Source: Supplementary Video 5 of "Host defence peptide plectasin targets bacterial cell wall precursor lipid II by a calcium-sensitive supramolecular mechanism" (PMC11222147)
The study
The authors use solid-state NMR, high-speed atomic force microscopy (HS-AFM) and activity assays to study how plectasin, a fungal host defence peptide already known to target the bacterial cell wall precursor lipid II, acts on membranes, and whether calcium ions and membrane composition matter.

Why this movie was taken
It is one of a set of HS-AFM movies that vary calcium and lipid composition. There are no cells: the sample is a supported lipid bilayer on mica, made of DOPC/DOPG (1:1, DOPG being anionic) with 1% lipid II, in buffer with 1 mM Ca2+. Plectasin is added to 1 µM. A companion movie uses the same membrane without Ca2+. Single panel, no fluorescent marker; the image is surface topography, and the colour scale is not given (by AFM convention, brighter is higher). Imaging rate 0.5 frames per second; printed clock 0 to 360 s, counted from plectasin addition according to the methods. Scale bar 100 nm.

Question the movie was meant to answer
Does the surface of an anionic, lipid II-containing membrane change after plectasin is added in the presence of calcium, and if so how, where and when?

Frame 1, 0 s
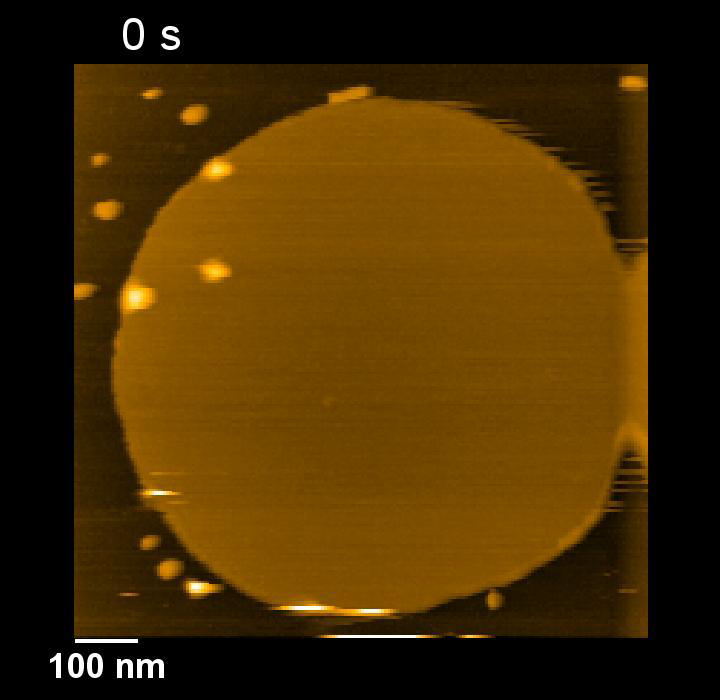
The system is a single patch of lipid bilayer on mica, a stripped-down stand-in for the outer face of a bacterial membrane. DOPC and anionic DOPG are mixed equally, and about one lipid in a hundred is lipid II, the carrier that delivers peptidoglycan building blocks across the membrane. Both phospholipids are fluid at room temperature, so lipid II should diffuse freely and be scattered as single molecules too small to resolve here. Plectasin is known to bind lipid II through its pyrophosphate and first sugar, withholding it from wall synthesis. The experiment asks whether binding also reorganises the membrane surface when Ca2+, which can interact with both the anionic lipids and the peptide, is present.

At clock 0 s the bilayer looks essentially unmodified: the patch, about 800 nm across, stands above the mica at a nearly uniform height, without domains, pores or peptide assemblies that I can resolve. Its rounded, mostly smooth border fits a fluid membrane whose line tension minimises exposed edge. The few tall particles on the patch and along its rim, and the lower ones on the mica, are probably unfused vesicles or lipid fragments; being present already, they are poor candidates for plectasin assemblies. Individual bound peptides could still go undetected.

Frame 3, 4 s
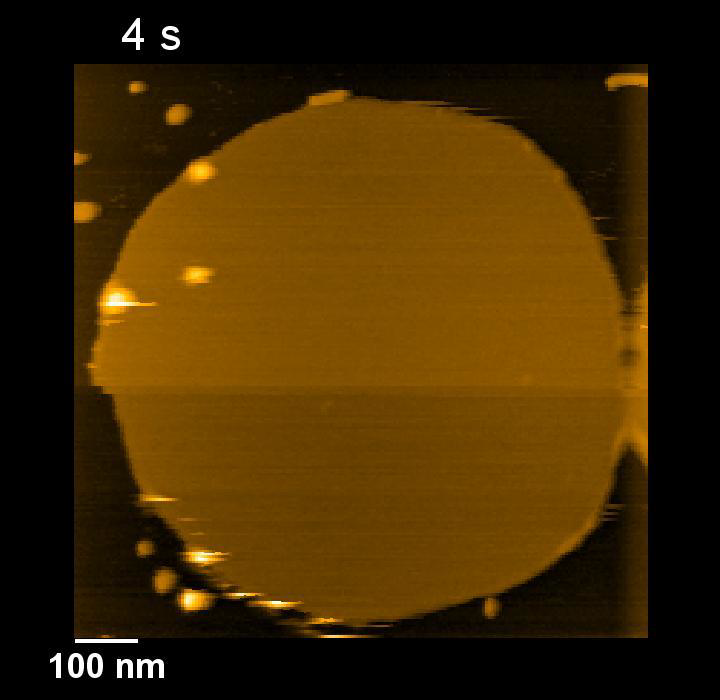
The membrane shows no resolvable response to plectasin in these first 4 s: the bilayer stays continuous and smooth, without domains, pores or raised assemblies. The step in height and outline across its middle is a jump partway through the scan. The rim and the particles beside it shift together there, so it is neither lipid flow nor a layer of bound peptide.

Plectasin may still be mixing into the buffer, or already binding scattered lipid II. Single peptide–lipid II complexes diffusing in a fluid bilayer would probably move too fast and stand too low to register at one image every 2 s. A visible structure would need many complexes to meet and slow down, so this flat surface argues against instant, large-scale assembly but not against binding.

The junction with the neighbouring membrane now shows a partial gap, and the rim nearest the low-lying particles looks rougher. Both could reflect mobile lipid edges or the disturbed scan, so I would not credit plectasin with either yet.

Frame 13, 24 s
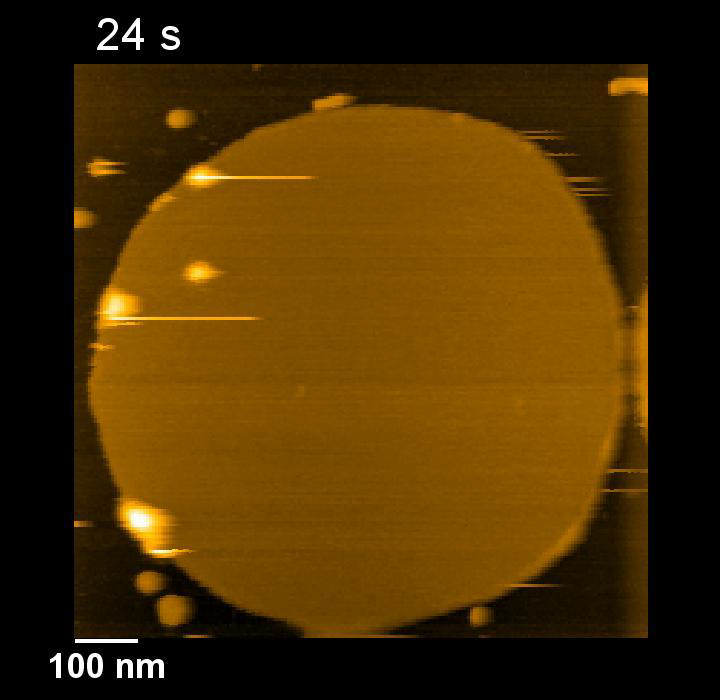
The bilayer still shows no surface-wide response to plectasin by 24 s. Its interior stays level, without domains or pores, and the mid-patch step has gone, as expected of a scan jump. The rough rim noted at 4 s had also largely smoothed by 8 s, so it was not progressive damage. Two faint, low bumps in the interior, overlooked at 4 s, persist without growing or multiplying. They could be small clusters or local defects, and nothing shows they formed by lipid II binding.

The clear change is at one stretch of rim. The tallest of the nearby mica particles loses its high part between 8 and 10 s. In the next image, at 12 s, the smallest of these particles is gone and a tall body sits on the rim; it enlarges, and by 24 s lies farther along the edge, apparently joined with a neighbouring rim particle. Loose lipid fragments or vesicles are therefore probably collecting at the exposed bilayer edge, perhaps nudged by the tip. Plectasin or Ca2+ could promote such sticking, but growth at a single debris-rich site is weak evidence for peptide assembly.

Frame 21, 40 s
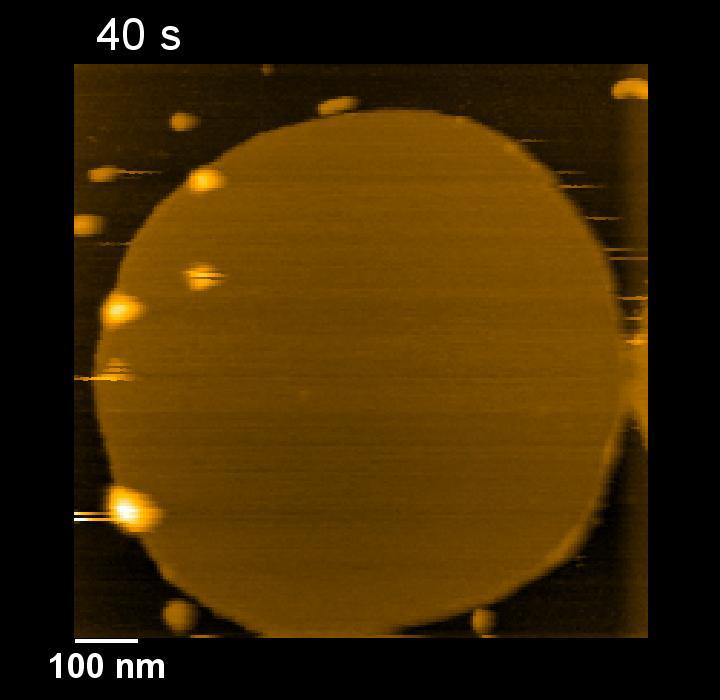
The bilayer absorbs a neighbouring particle, showing that its edge is still fluid, while its interior again shows no resolvable response to plectasin. At 34 s a small particle lies on the mica just off the rim, below the tall body; by 38 s the membrane bulges out to meet it, with a small knob where the particle had been. By 40 s the bulge has flattened into a smoother, slightly fuller edge that keeps one small raised spot. Line tension probably drives this, since merging removes exposed edge. The particle stood clearly higher above the mica than the bilayer does, so it was not a plain single-bilayer disc. It was more probably a small vesicle or thicker lipid body, and the raised spot may be what has not spread into the sheet.

The tall rim body loses its trailing part by 26 s, then persists without sustained growth. A streaky feature appears farther along that rim at 40 s, perhaps loosely attached material. At least one faint interior bump remains, without multiplying, so widespread plectasin–lipid II assembly is still not evident.

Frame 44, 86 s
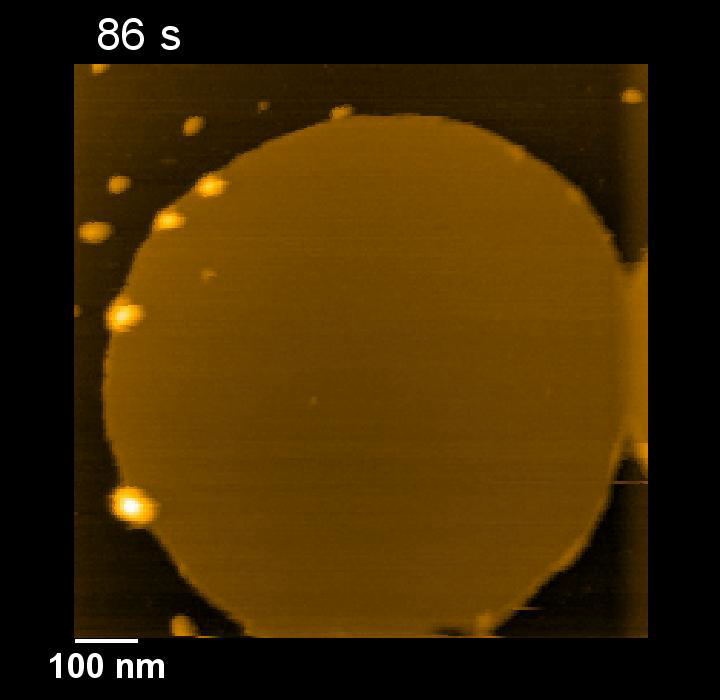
The membrane interior still shows no resolvable domains, pores or spreading assemblies by 86 s; activity remains at the edges. A tall, streaky particle on the bilayer persists until 72 s, its streaks suggesting loose attachment. In the next image, at 74 s, only a low stub remains, and a tall body has appeared on the rim about 100 nm away. Loss and arrival within the same 2 s make it likely that the particle itself moved, by diffusion or a push from the tip, and was caught at the exposed edge. Neither requires plectasin.

At the lower rim, the bilayer has joined a particle that lay just outside it, leaving a knob beside a small notch. The contact with the neighbouring membrane also looks broader, consistent with edge lipids continuing to flow and merge. The outline is now slightly more scalloped, however, the opposite of what line tension alone would favour, and small raised spots persist on the upper-right rim from about 60 s. Peptide or Ca2+ altering the edge is a guess worth testing in later frames. The streaky rim feature at 40 s was transient, gone by 48 s.

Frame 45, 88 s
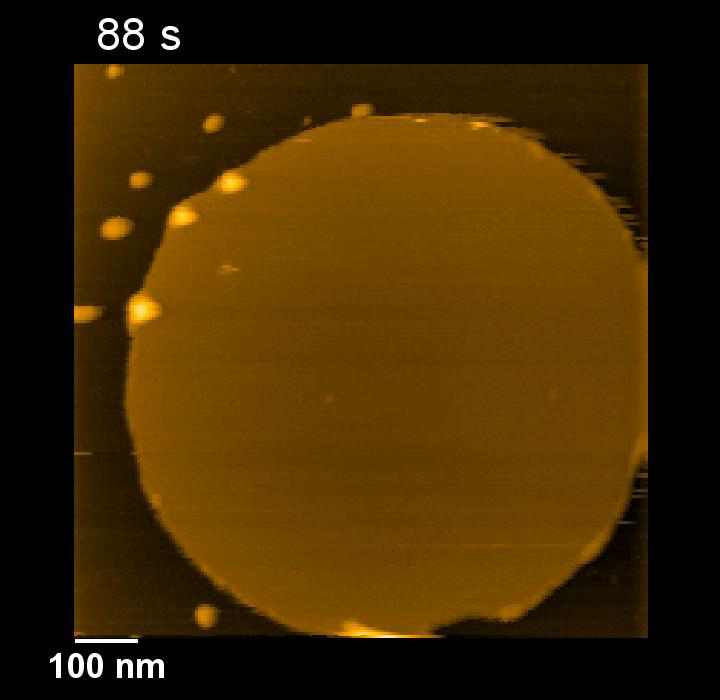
The tall body on the lower-left rim lets go of the membrane within this one 2 s image, while the bilayer interior still shows no resolvable response to plectasin. Only a low bump remains at its site, and the rim there is otherwise intact, so the body was probably an adhering vesicle or lipid clump rather than a growing, embedded peptide–lipid II assembly. Tall, streaked material now lies at the bottom rim, partly out of view. It could be the same body, moved along the edge or dragged by the tip, but the transfer itself is not seen.

Small tall spots and streaks also appear along the top and right rim, suggesting loose debris or poorer tip tracking. A small mica particle seems to have moved closer to the upper rim. The whole patch has shifted in view, so the more exposed lower notch is not new damage. The faint interior bumps shift with it, which favours fixed defects or anchored clusters over freely diffusing complexes.

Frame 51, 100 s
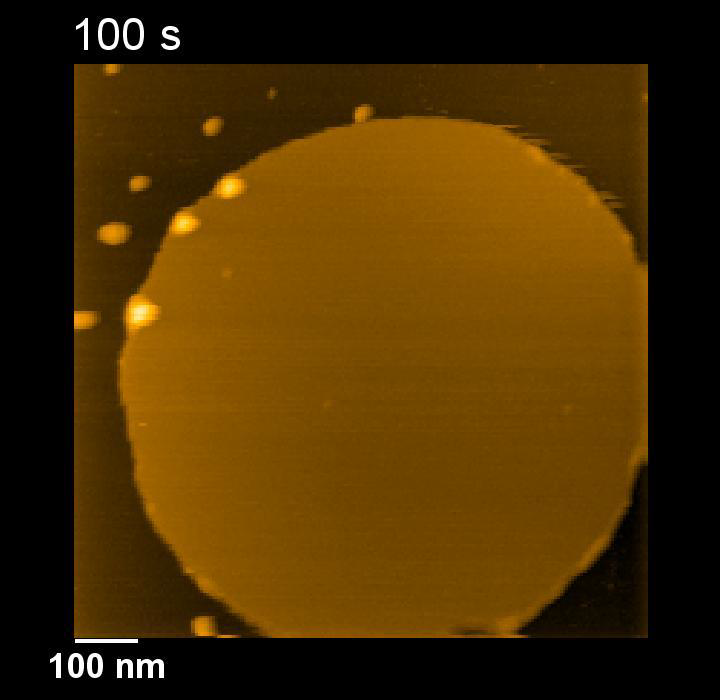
The bilayer interior still gives no resolvable response to plectasin at 100 s: it stays level, with no domain, pore or growing assembly. The remnant left on the membrane after the tall streaky particle went becomes a fainter, compact spot, as expected if residual loose material is leaving rather than accumulating. Of the other faint bumps, the one nearer the neighbouring membrane appears to move about 20–30 nm relative to the other, late in the interval. This weakens the earlier fixed-defect reading for that one, though it moves far too slowly for a freely diffusing lipid.

Loose debris remains mobile. Tall spots on the upper rim come and go within single images, and a small mica particle near that rim is farther out by 96–100 s. The lower-left rim keeps its low bump and gains a second slight one, a possible site of edge attachment but equally just lipid. The tall material at the bottom rim is no longer visible, but that edge has drifted out of view, so its fate is unknown.

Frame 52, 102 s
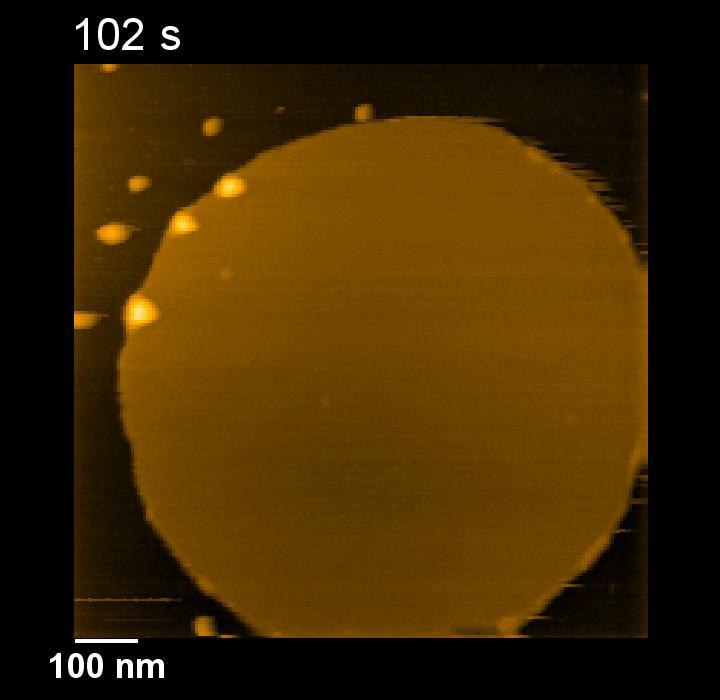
The membrane still shows no resolvable response to plectasin over these 2 s: the patch keeps its outline and continuous interior, with no domain, pore or growing assembly. Its apparent darkening is not thinning, because the mica darkens too, as a shift in height levelling would produce. Streaks lengthen along the right rim, where the tip probably tracks the drop to mica poorly, and isolated streaks cross the bare mica. They could include loose material, but the membrane edge behind them does not retreat.

The faint bump nearer the neighbouring membrane shifts again, by roughly 15 nm, while the other bump and the compact remnant stay almost still. This supports a slowly mobile object, perhaps a small cluster dragging on the support or pushed by the tip; nothing identifies it as plectasin–lipid II. The small mica particle above the upper rim now lies about 25–30 nm away from its last position, back toward the bilayer, so it wanders rather than steadily departing.

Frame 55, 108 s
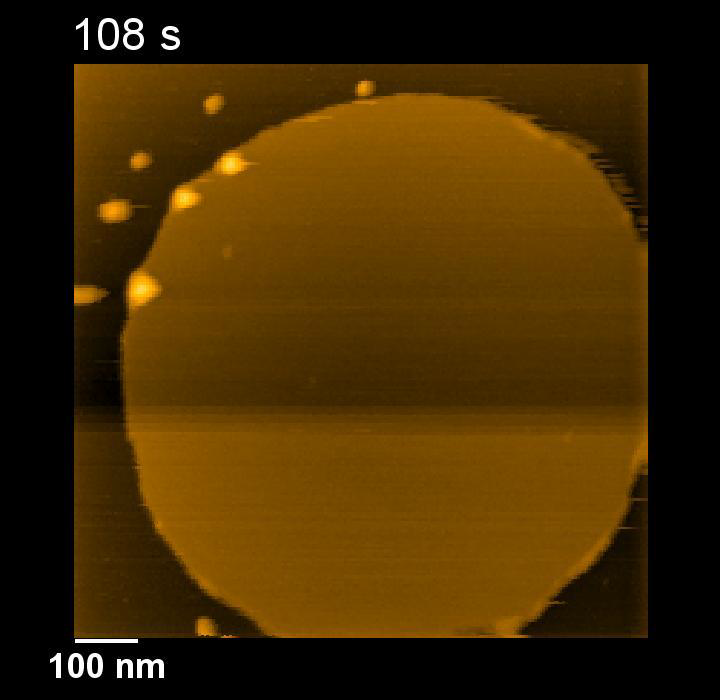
The membrane still shows no resolvable response to plectasin by 108 s. The sharp band across its middle is not a phase boundary or a thinned domain: it appears within one image and crosses bare mica too, and the patch lies about 35 nm displaced above it but not below, so the sample position or height control jumped mid-scan.

The faint bump nearer the centre now appears about 20–25 nm out of place relative to the rim particles and the compact remnant, which shift together. This weakens the reading of it as fixed. The other bump shifts by a similar distance and back, but it lies below the jump, so its motion is less certain. Both fit small bodies dragging on the support or nudged by the tip. Neither visibly grows, and nothing ties them to plectasin–lipid II.

The small mica particle moves outward again by 104 s, then is not seen at 108 s, probably carried out of view by the shift. The tall rim bodies stay attached.

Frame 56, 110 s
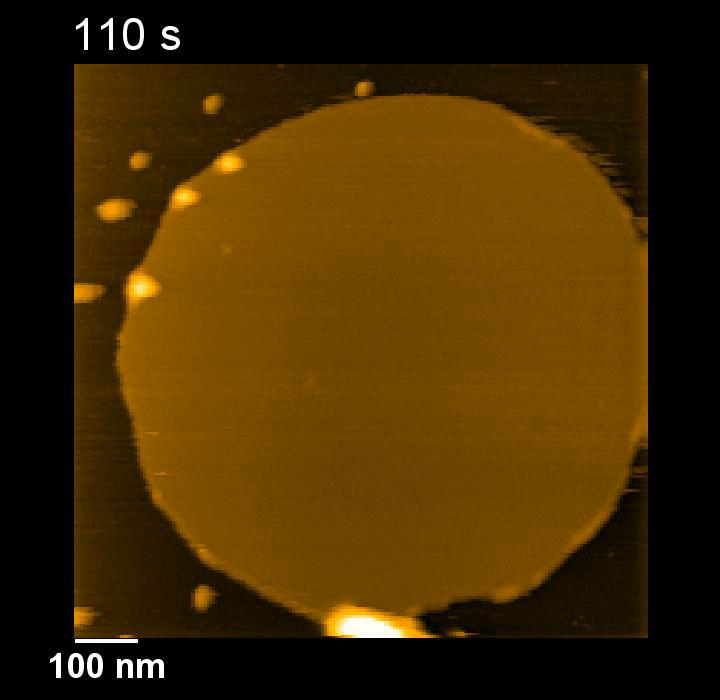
The bilayer interior is still level and continuous at 110 s, with no resolvable response to plectasin. The sharp band is gone and the membrane reads at one height across it, confirming a scan jump.

The conspicuous tall body on the lower rim, roughly 170 nm across, need not be new. That edge has moved back into view by about 50 nm, and tall material was already there at 88 s, so it probably stayed while hidden. Its bulk suggests an attached vesicle or lipid aggregate. The adjoining notch likewise comes back into view, its top just visible at 108 s, so it cannot be scored as fresh membrane loss, although contact with the body may be shaping the edge there.

The central faint bump and compact remnant hardly move. A faint spot nearer the neighbouring membrane lies about 55 nm from the earlier bump, relative to the lower rim. If it is the same object, it is the more mobile one, but it is too faint for certainty.

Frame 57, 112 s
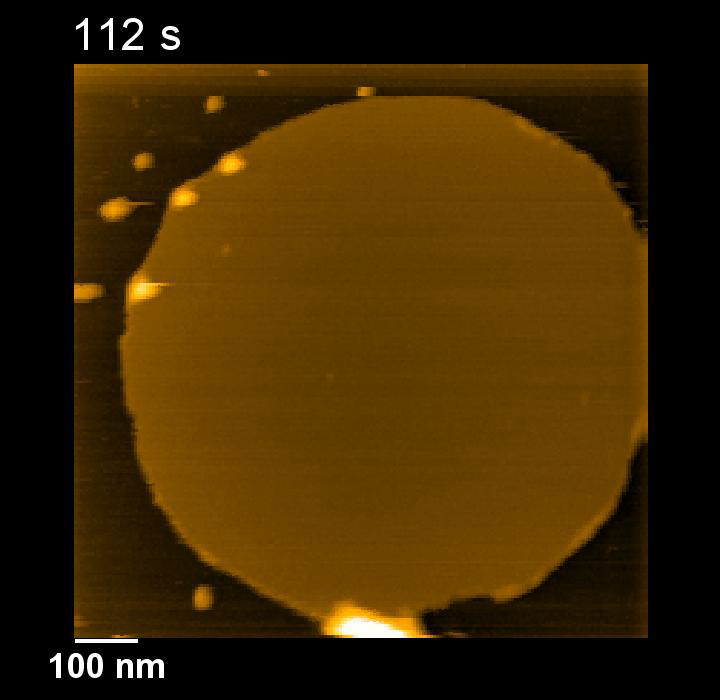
The bilayer still shows no resolvable response to plectasin: its interior stays level, without domains, pores or growing assemblies. What moves is on the membrane. The central faint bump shifts about 30 nm toward the neighbouring membrane, while the fainter spot near that membrane moves a similar distance the opposite way. The compact remnant and rim particles hardly shift. Opposite displacements rule out simple drift and make a one-directional tip push less likely, so both bumps are probably small mobile bodies, and the central one is less settled than the 110 s note suggested. One such step in 2 s implies motion thousands of times slower than a free lipid, compatible with a cluster dragging on the support, but neither bump grows and nothing identifies either as plectasin–lipid II.

The flattened upper rim and cut-off particle beside it lie at a scan jump, so they are not membrane loss. A mica particle at the lower-left corner has almost vanished, perhaps detached or moved out of view.

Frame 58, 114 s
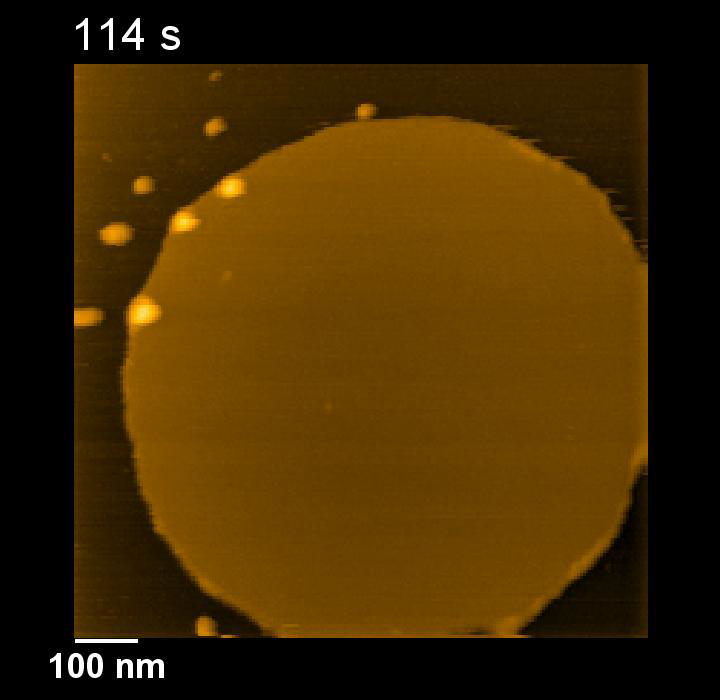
The bilayer still shows no resolvable response to plectasin: its interior remains level and continuous, without pores, domains or growing assemblies. The upper rim is rounded again, confirming that its flattening at 112 s was a scan jump. The small particle there is now seen whole, touching the rim without visibly merging, unlike the fragment absorbed near 40 s. It may be a lipid fragment that has not yet fused, or debris that cannot.

The central bump hardly moves once the patch's roughly 40 nm shift is allowed for, so its 30 nm step at 112 s was not the start of steady travel. Such stop-and-go motion suits a small body catching on the support or occasionally nudged by the tip. The fainter spot near the neighbouring membrane is now too weak to follow confidently. The three tall bodies on the upper-left rim stay attached and do not grow.

The large body and notch at the lower rim have mostly moved out of view, so this is neither detachment nor healing.

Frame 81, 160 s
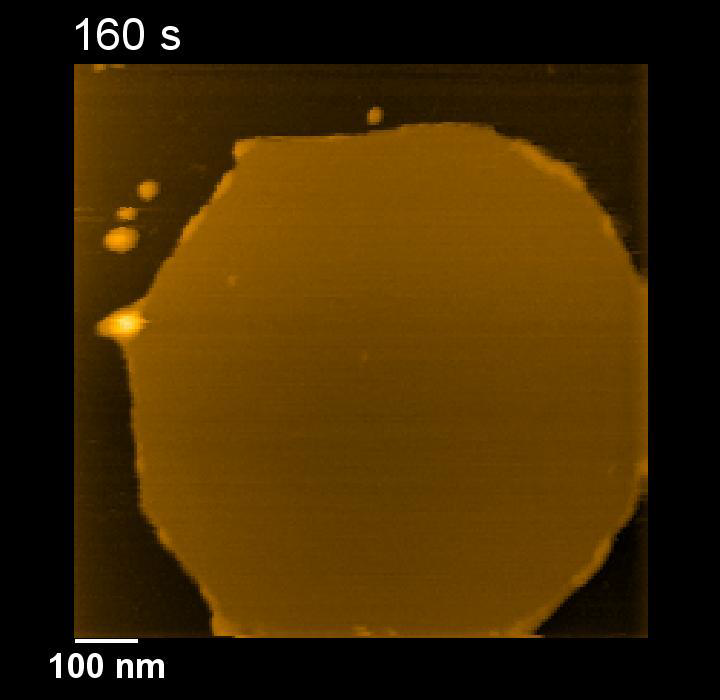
The membrane now gains a raised zone at its exposed edge, while the interior beyond it still lacks resolvable domains or pores. On the upper-right shoulder, a small raised spot is clear by 118 s and several line the rim by 124 s. By about 140 s they have joined into one strip roughly 150 nm long, which is about 25 nm wide at 160 s. It stays in place from image to image with a clear inner border, so edge-tracking error alone is unlikely. Plectasin–lipid II complexes are probably gathering where the edge offers nucleation sites, although the image reports only height.

The upper-left edge is remodelled at the same time. Of its three tall bodies, the middle one shrinks by 130 s and is a low bulge by 134 s; the upper one vanishes between 138 and 140 s. Both probably emptied into the sheet, and the rim there stays slightly raised. Between 142 and 144 s the bilayer reaches out to a mica particle, and the neck beside that contact fills by 160 s. The third tall body joins its mica neighbour in a pointed tip between 156 and 158 s. Line tension on a fluid edge held at such contacts probably makes the outline angular.

The compact remnant stays fixed, while the central faint bump, if the same object, has moved about 100 nm without growing.

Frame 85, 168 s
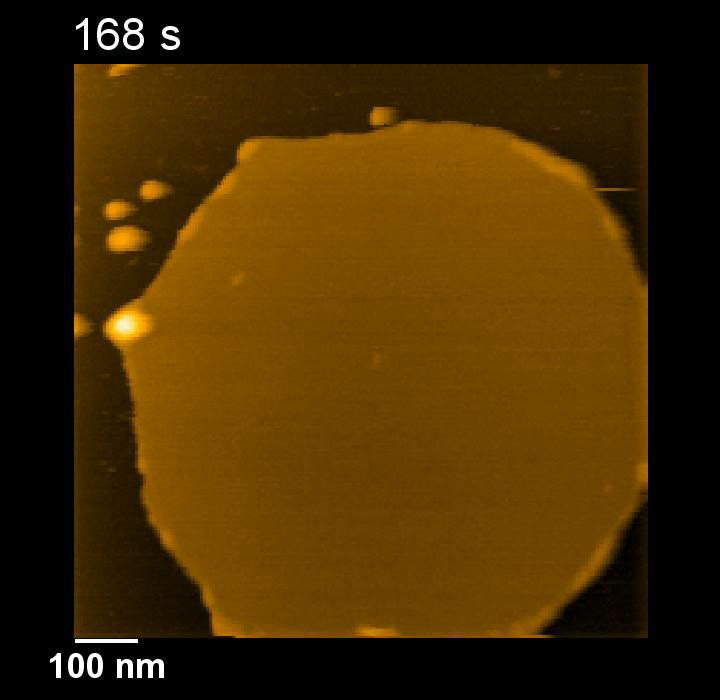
The membrane keeps its angular, particle-held outline and the raised strip on its upper-right shoulder, and its interior still shows no resolvable domains or pores by 168 s. The fast reshaping of the outline has largely paused, as if the edge has settled between its contacts. The lower-left corner softens slightly, consistent with line tension. The raised strip looks a little broader, but a change in the tip in these frames blurs all edges, so this need not be growth.

The third tall rim body has lost its pointed outer end: it shortens by 162 s and is rounded by 164 s. The attached material was probably drawn into the body, so that tip was a passing stage rather than a lasting bridge. The smallest nearby mica particle, a newcomer since 158 s, moves about 15–20 nm relative to its neighbours, so it is only loosely held.

New spots beside the rim body and mica particles share their scan lines, while the particles gain matching shoulders; both are probably tip repeats, not arriving material.

The compact remnant stays fixed, while the central bump moves roughly 10–15 nm. Their slightly clearer appearance could come from the altered tip, so it does not show peptide accumulation.

